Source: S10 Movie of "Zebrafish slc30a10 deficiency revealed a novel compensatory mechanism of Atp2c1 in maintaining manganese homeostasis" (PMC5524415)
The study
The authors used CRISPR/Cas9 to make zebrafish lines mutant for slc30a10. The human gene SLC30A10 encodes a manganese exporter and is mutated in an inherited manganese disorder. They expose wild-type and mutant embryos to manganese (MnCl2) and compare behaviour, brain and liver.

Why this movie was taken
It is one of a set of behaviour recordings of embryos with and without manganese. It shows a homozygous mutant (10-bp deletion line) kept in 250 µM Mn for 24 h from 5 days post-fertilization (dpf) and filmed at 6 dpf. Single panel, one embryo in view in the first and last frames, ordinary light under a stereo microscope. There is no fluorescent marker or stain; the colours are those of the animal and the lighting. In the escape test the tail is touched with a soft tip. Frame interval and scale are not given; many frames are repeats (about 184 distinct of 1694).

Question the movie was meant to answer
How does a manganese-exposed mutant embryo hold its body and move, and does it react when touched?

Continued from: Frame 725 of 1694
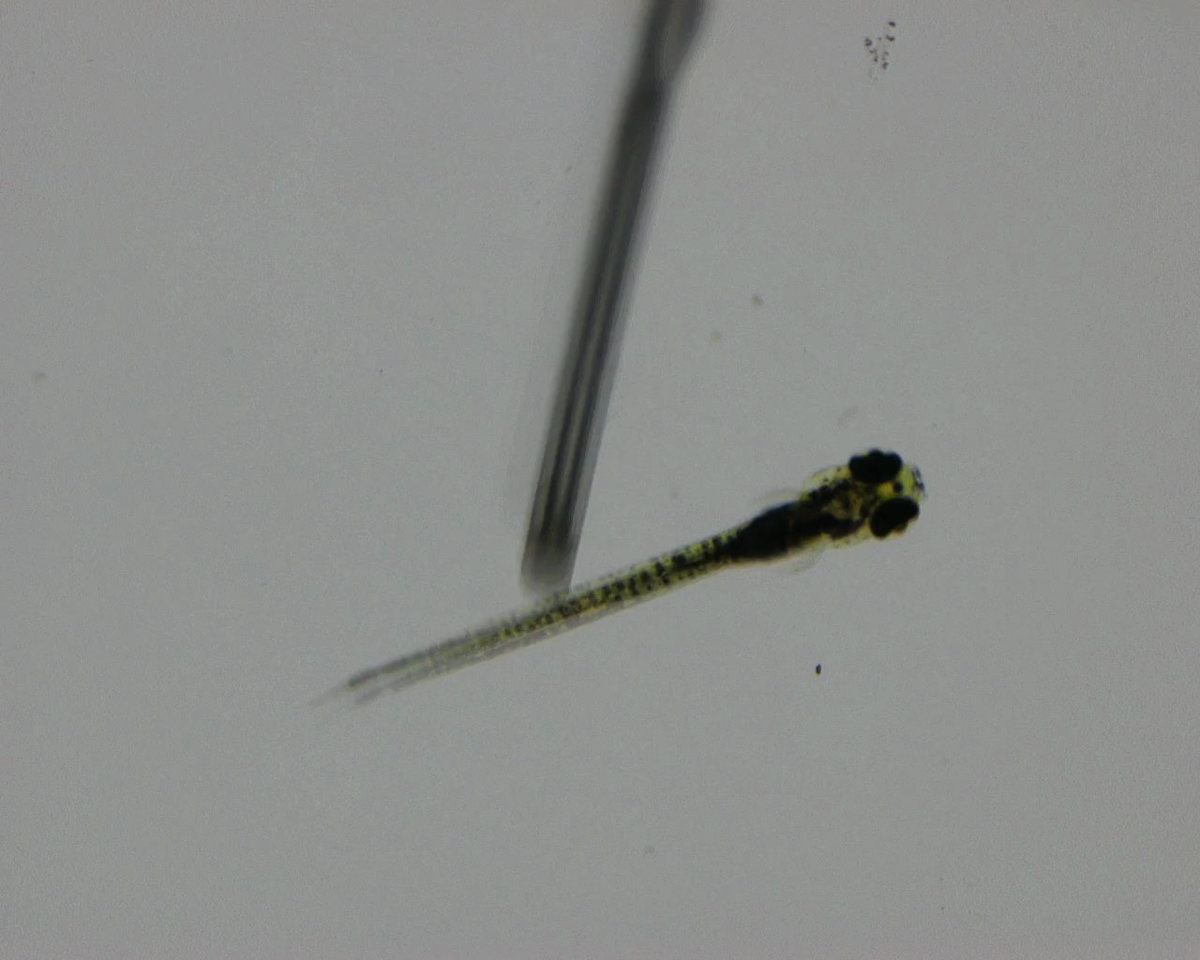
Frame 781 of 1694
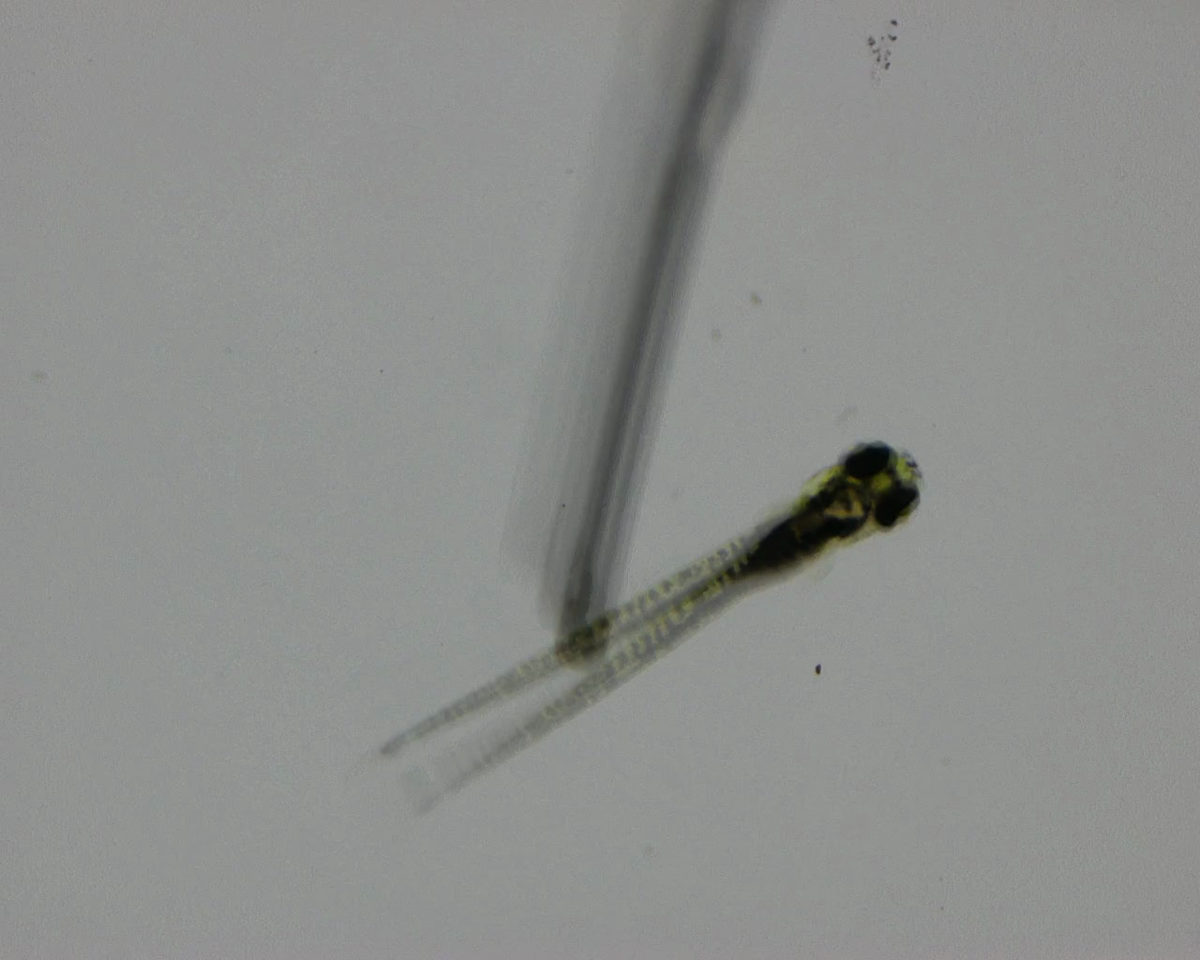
The larva lets the second touch pass without an escape and then takes a third push in the same passive way. The tail swings only while the tip presses on it, and when the tip backs off around frame 762 the straightened body rests at its new angle. The delayed response I left open therefore does not appear. The push also rolls the trunk slightly about its long axis: the pigment rows become uneven and the pectoral fins no longer show as a matched pair, so the even posture is easily disturbed by light contact.

When the tool strikes again, the rear trunk appears at two blended positions, both nearly straight, the newer one further from the tip. The head turns slightly in the same rotational sense, as if the notochord-stiffened body pivots as one piece around the front trunk. A C-bend would instead bring head and tail toward the same side.

Habituation can quiet escape circuits during repeated touch, but the first clear contact also failed, so it is an unlikely full explanation. A weakened sensory-to-motor response fits better. Whether manganese has impaired sensory neurons, hindbrain, motor neurons or muscle remains unresolved, and this latest contact is still under way.

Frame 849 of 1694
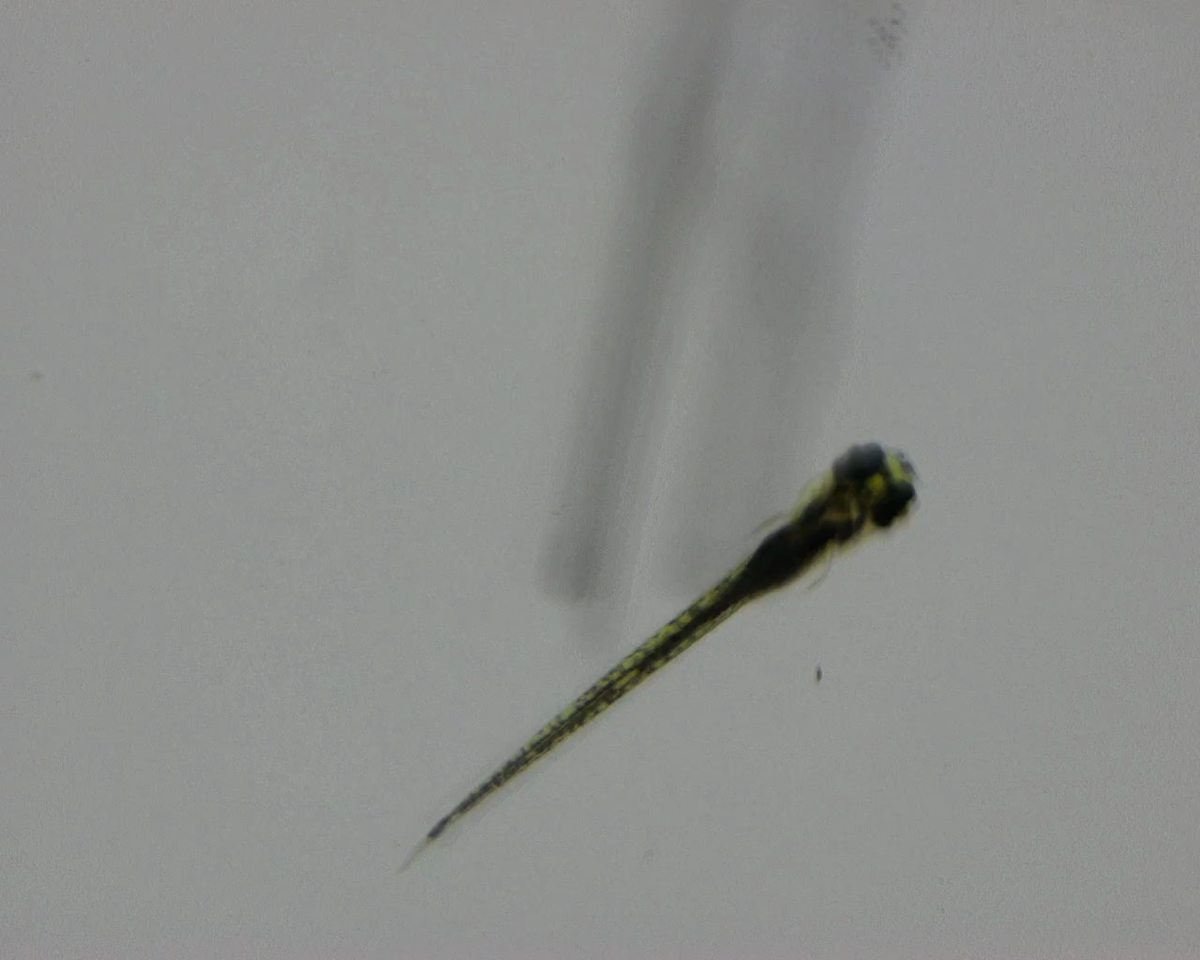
The larva takes the rest of the third push and then a fourth without an escape, and its tail moves only when the tip reaches it. By frame 792 the tail has settled at a new angle, where it stays as the tool backs off. Around frame 826 the returning tip nudges it slightly further, and it holds that position too as the tool lifts away.

This step-by-step displacement supports passive turning: the notochord probably keeps the trunk straight while water drag stops the rotation once the push ends. Contraction would more likely produce bending, recoil or tail beats, none of which I see.

The trunk does roll a little at the end, back toward symmetry: between about frames 832 and 844 the pigment rows become more even and both pectoral fins come into view beside the trunk, with no clear stroke. The last nudge, or water moved by the withdrawing tool, could have rolled it; a small active correction is possible. Later failed touches add less than the first, since habituation could contribute, and the site of the fault remains unknown.

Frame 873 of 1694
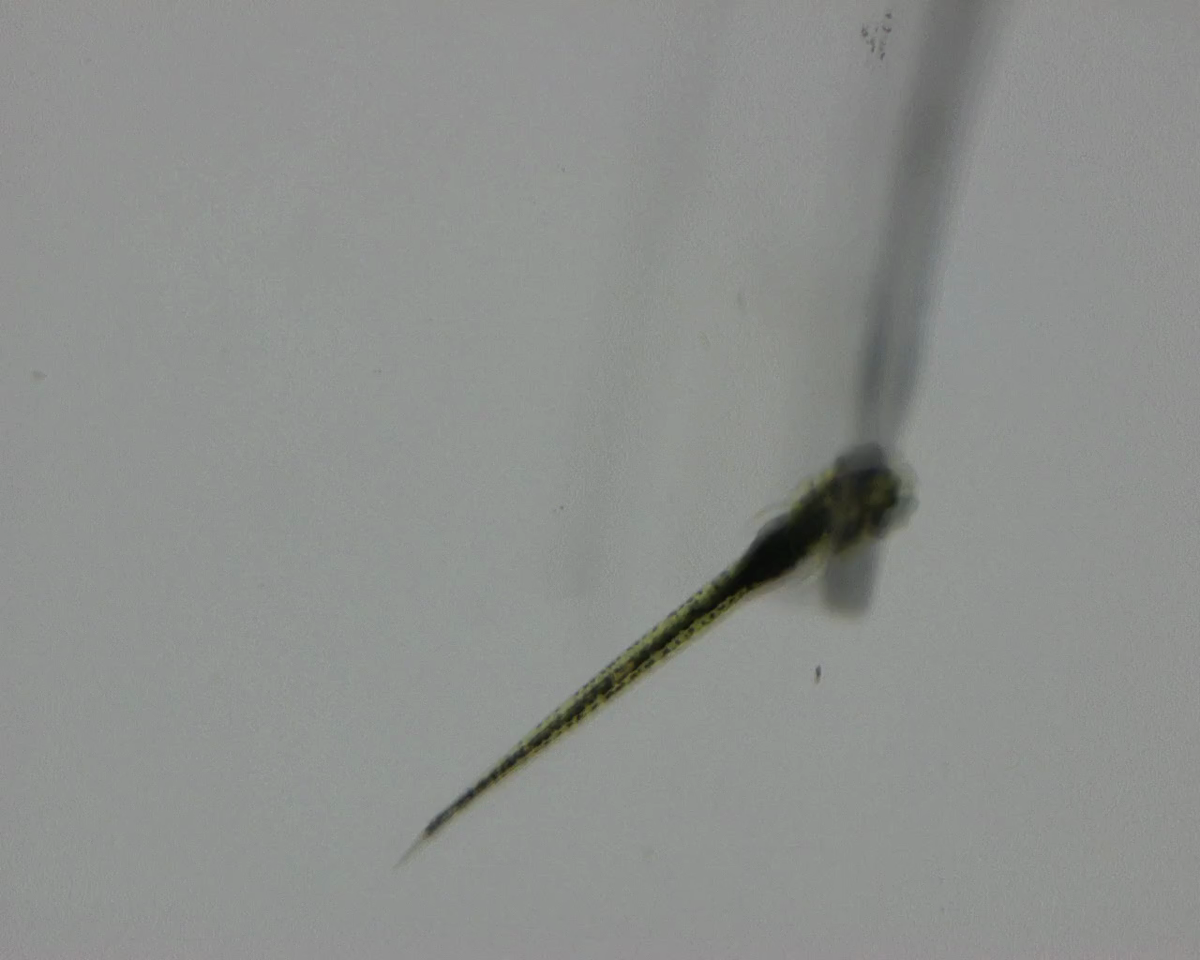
The larva still mounts no escape as the tool shifts from its tail to its head. The tip passes over the front of the body and then across the head, while the trunk stays straight and the tail tip barely moves. The stimulus now reaches different sensors: trigeminal neurons serve head skin, and this much darker shadow covers the eyes, unlike the weak shading earlier. In healthy larvae, either head touch or a looming shadow can drive hindbrain escape cells. No response to the shadow is visible, but the out-of-focus tip may be above the head rather than on it, so trigeminal touch is not yet clearly tested.

The trunk's pigment rows do change, from uneven to more symmetrical about a dark midline, suggesting a slight roll around the long axis. Tool pressure or water flow could cause this; a small active correction is possible, but I see no clear fin stroke. The eyes look smeared in the last frame, where blending with the tool could hide a small head movement.

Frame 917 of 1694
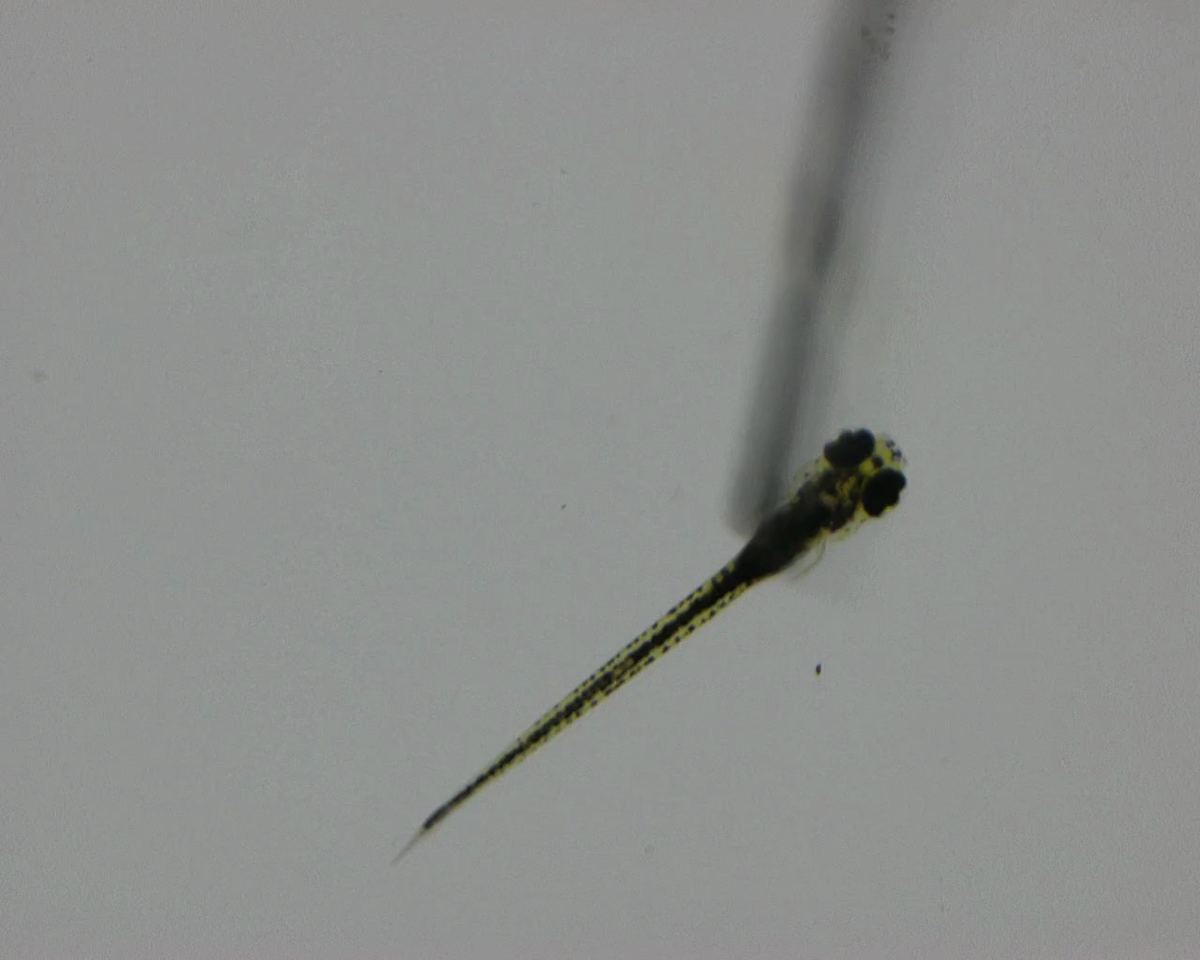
The larva again shows no escape as the tool's shadow leaves its head and the tip slides back beside its trunk, near the pectoral fin. Its eyes come clear of the shadow in almost the same place, and the tail tip barely moves, so the eye smearing in my last note was probably blending with the tool rather than a head turn. Neither the passing shadow nor the return of light draws a visible startle. That fits low responsiveness, but the tip stays blurred and does not displace the body, so skin contact is unproven and this adds little to the earlier failed touches.

The larva holds its even-eyed posture. The yellow pigment cells over the head, with a dark midline stripe between paired rows along the trunk, favour a back-up view. If so, the larva can stay upright once turned, although support from the dish floor could substitute for active vestibular control.

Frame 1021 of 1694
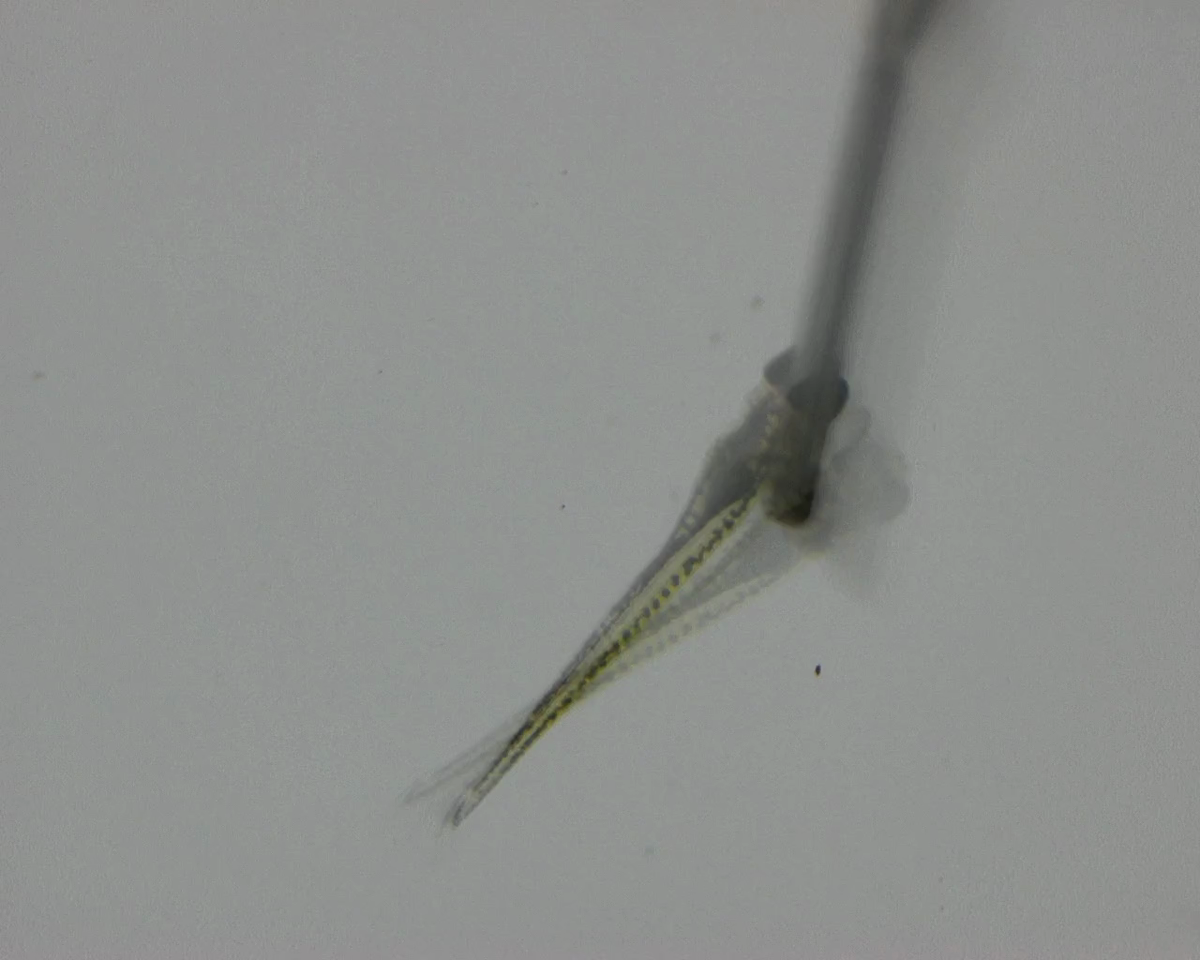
The larva's front half now swings and rolls under the tool, the largest displacement of the head so far and the first convincing contact near it. Up to about frame 969 it ignores the tip passing over its head and beside the pectoral fin. Its trunk then begins to roll, first slightly, then by frame 988 enough to carry the dorsal pigment row toward one edge and bring the belly bulge out on the other, much like the tilt it had at the start. During this roll the tail tip shifts a little toward the belly side while the head stays put; only afterwards does the head swing to a new angle.

Passive turning explains most of this: the head moves the way the tool sweeps, and as it does the tail tip shifts back to the opposite side, as a stiff body does when pivoting about its rear trunk. A C-bend would carry both ends toward one side. The small early tail shift comes before the head swing and could be part of the roll or a weak contraction. Blended frames overlap several positions, so a trigeminally triggered contraction cannot be excluded.

The roll shows that the back-up posture is easily upset, making passive support more plausible than strong vestibular control. Recovery after release will be the better test.

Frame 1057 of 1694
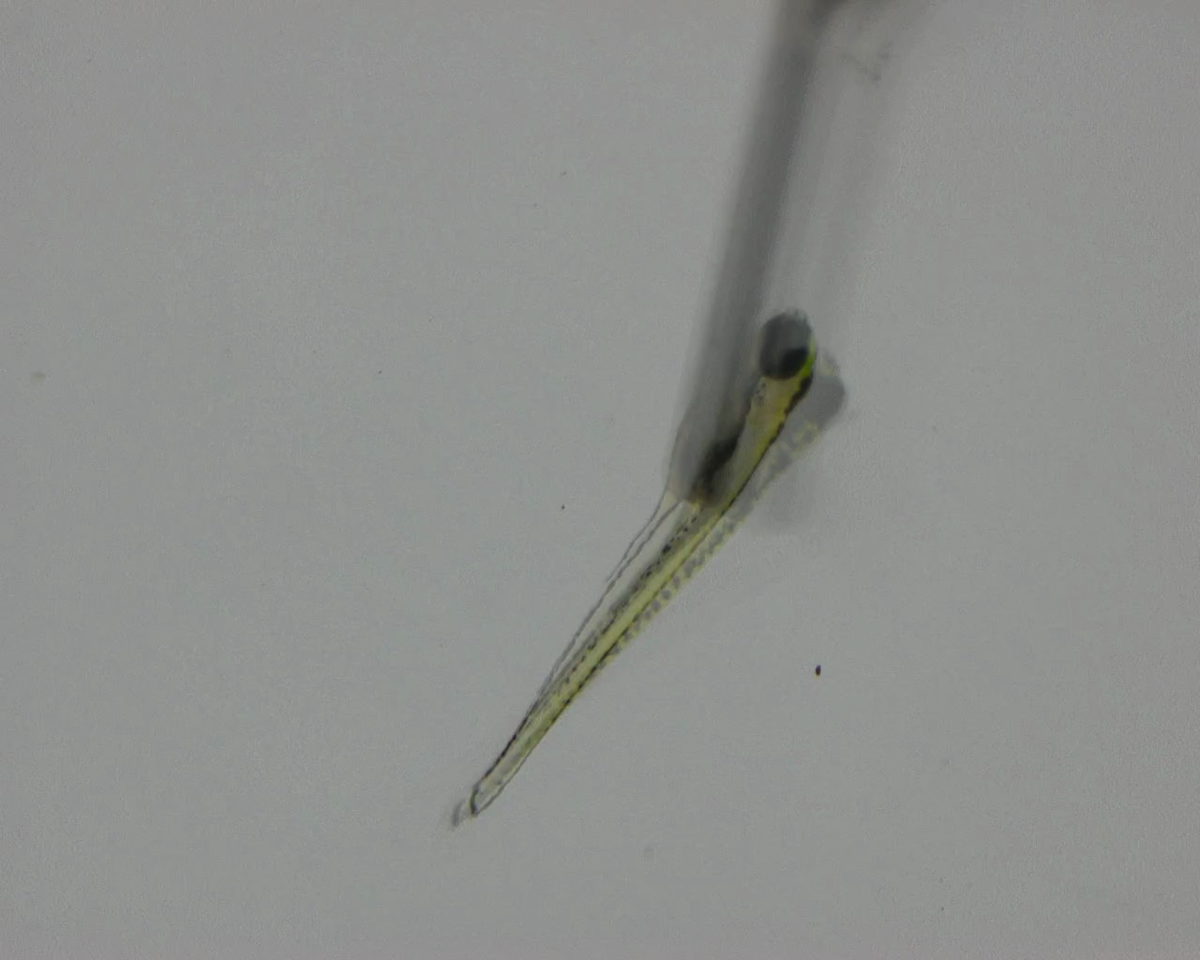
The larva ends up fully on its side for the first time, and no righting or escape is visible. As the sweep ends, its body is straight and half-rolled with the eyes close together, with no tail beat or swim-off. That makes the trigeminally triggered contraction I left open less likely, since an escape would normally carry the animal away.

As the tool crosses to the belly side, the trunk rolls further, until one round eye is in profile, the dorsal pigment lies along one edge and the dark gut-bladder region along the other. The head and trunk shift with the tool while the tail tip barely moves, so passive dragging and rolling explain this best; the blended positions could still hide a weak twitch.

A healthy larva's otoliths and vestibulospinal neurons would oppose such a roll. Losing the back-up posture so easily favours dish-floor support over active balance, but the tool still touches or nearly touches the trunk, so recovery after release remains untested.

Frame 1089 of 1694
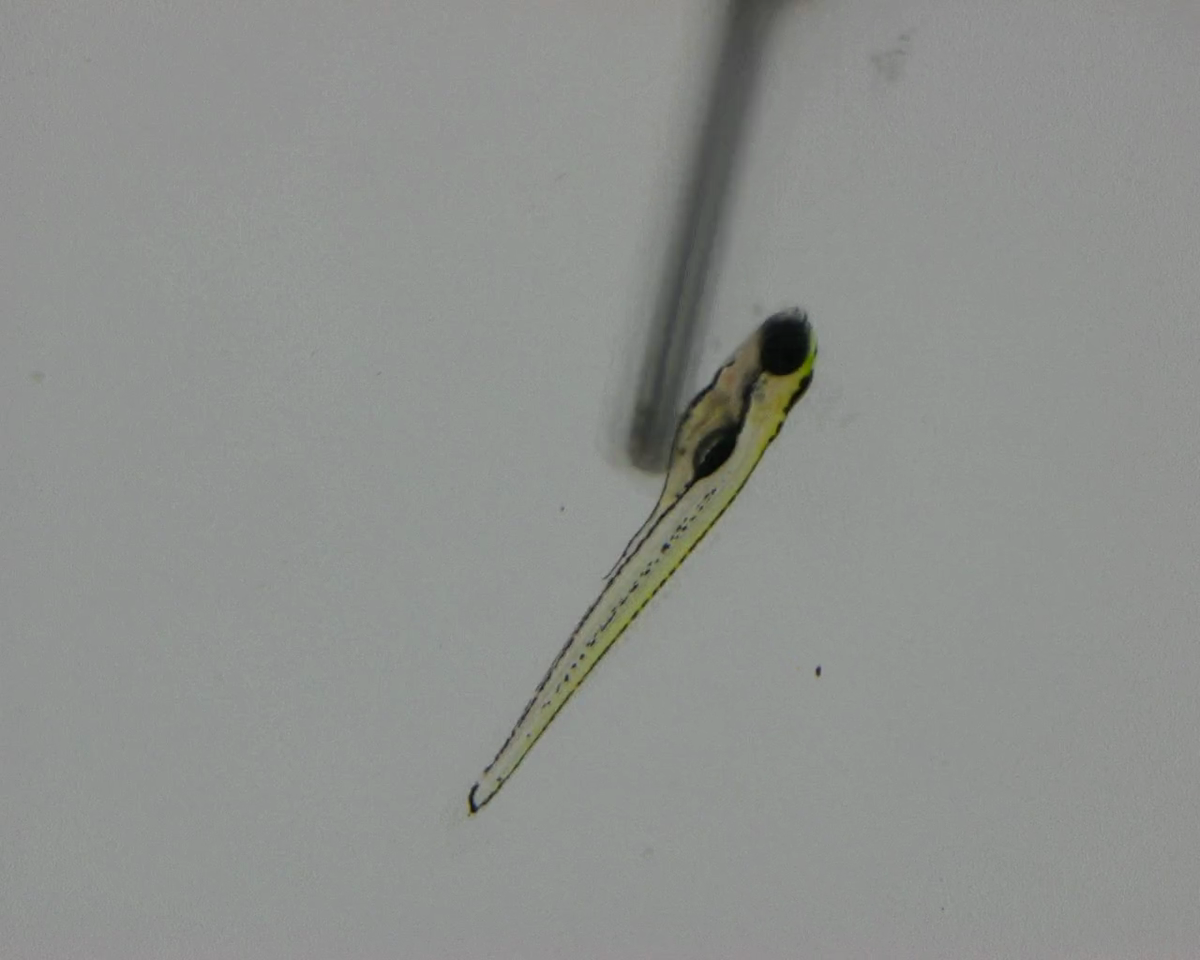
The larva fails the recovery test I was waiting for, at least over this interval: it lies fully on its side and makes no righting movement once the tip slides off its trunk. One eye, the gut and the dorsal pigment row settle into clean profile, and the head and tail tip then hold still. The fading second outline is the earlier pose blending out, not movement. Otolith input should now signal a large tilt, so either that signal is weak or the brainstem and spinal circuits do not turn it into trunk and fin movement.

The profile also shows the swim bladder as a sharp dark oval with a bright centre, as expected when trapped gas refracts light, so it is probably at least partly inflated. A filled bladder does not by itself keep a larva upright: in healthy larvae the centres of mass and buoyancy lie close together, so posture in roll is probably unstable and needs repeated small corrective bends near the bladder (PMC10006170). No such bend is visible here.

The tip returns close beside the belly at the end, without visible response, but contact is uncertain.

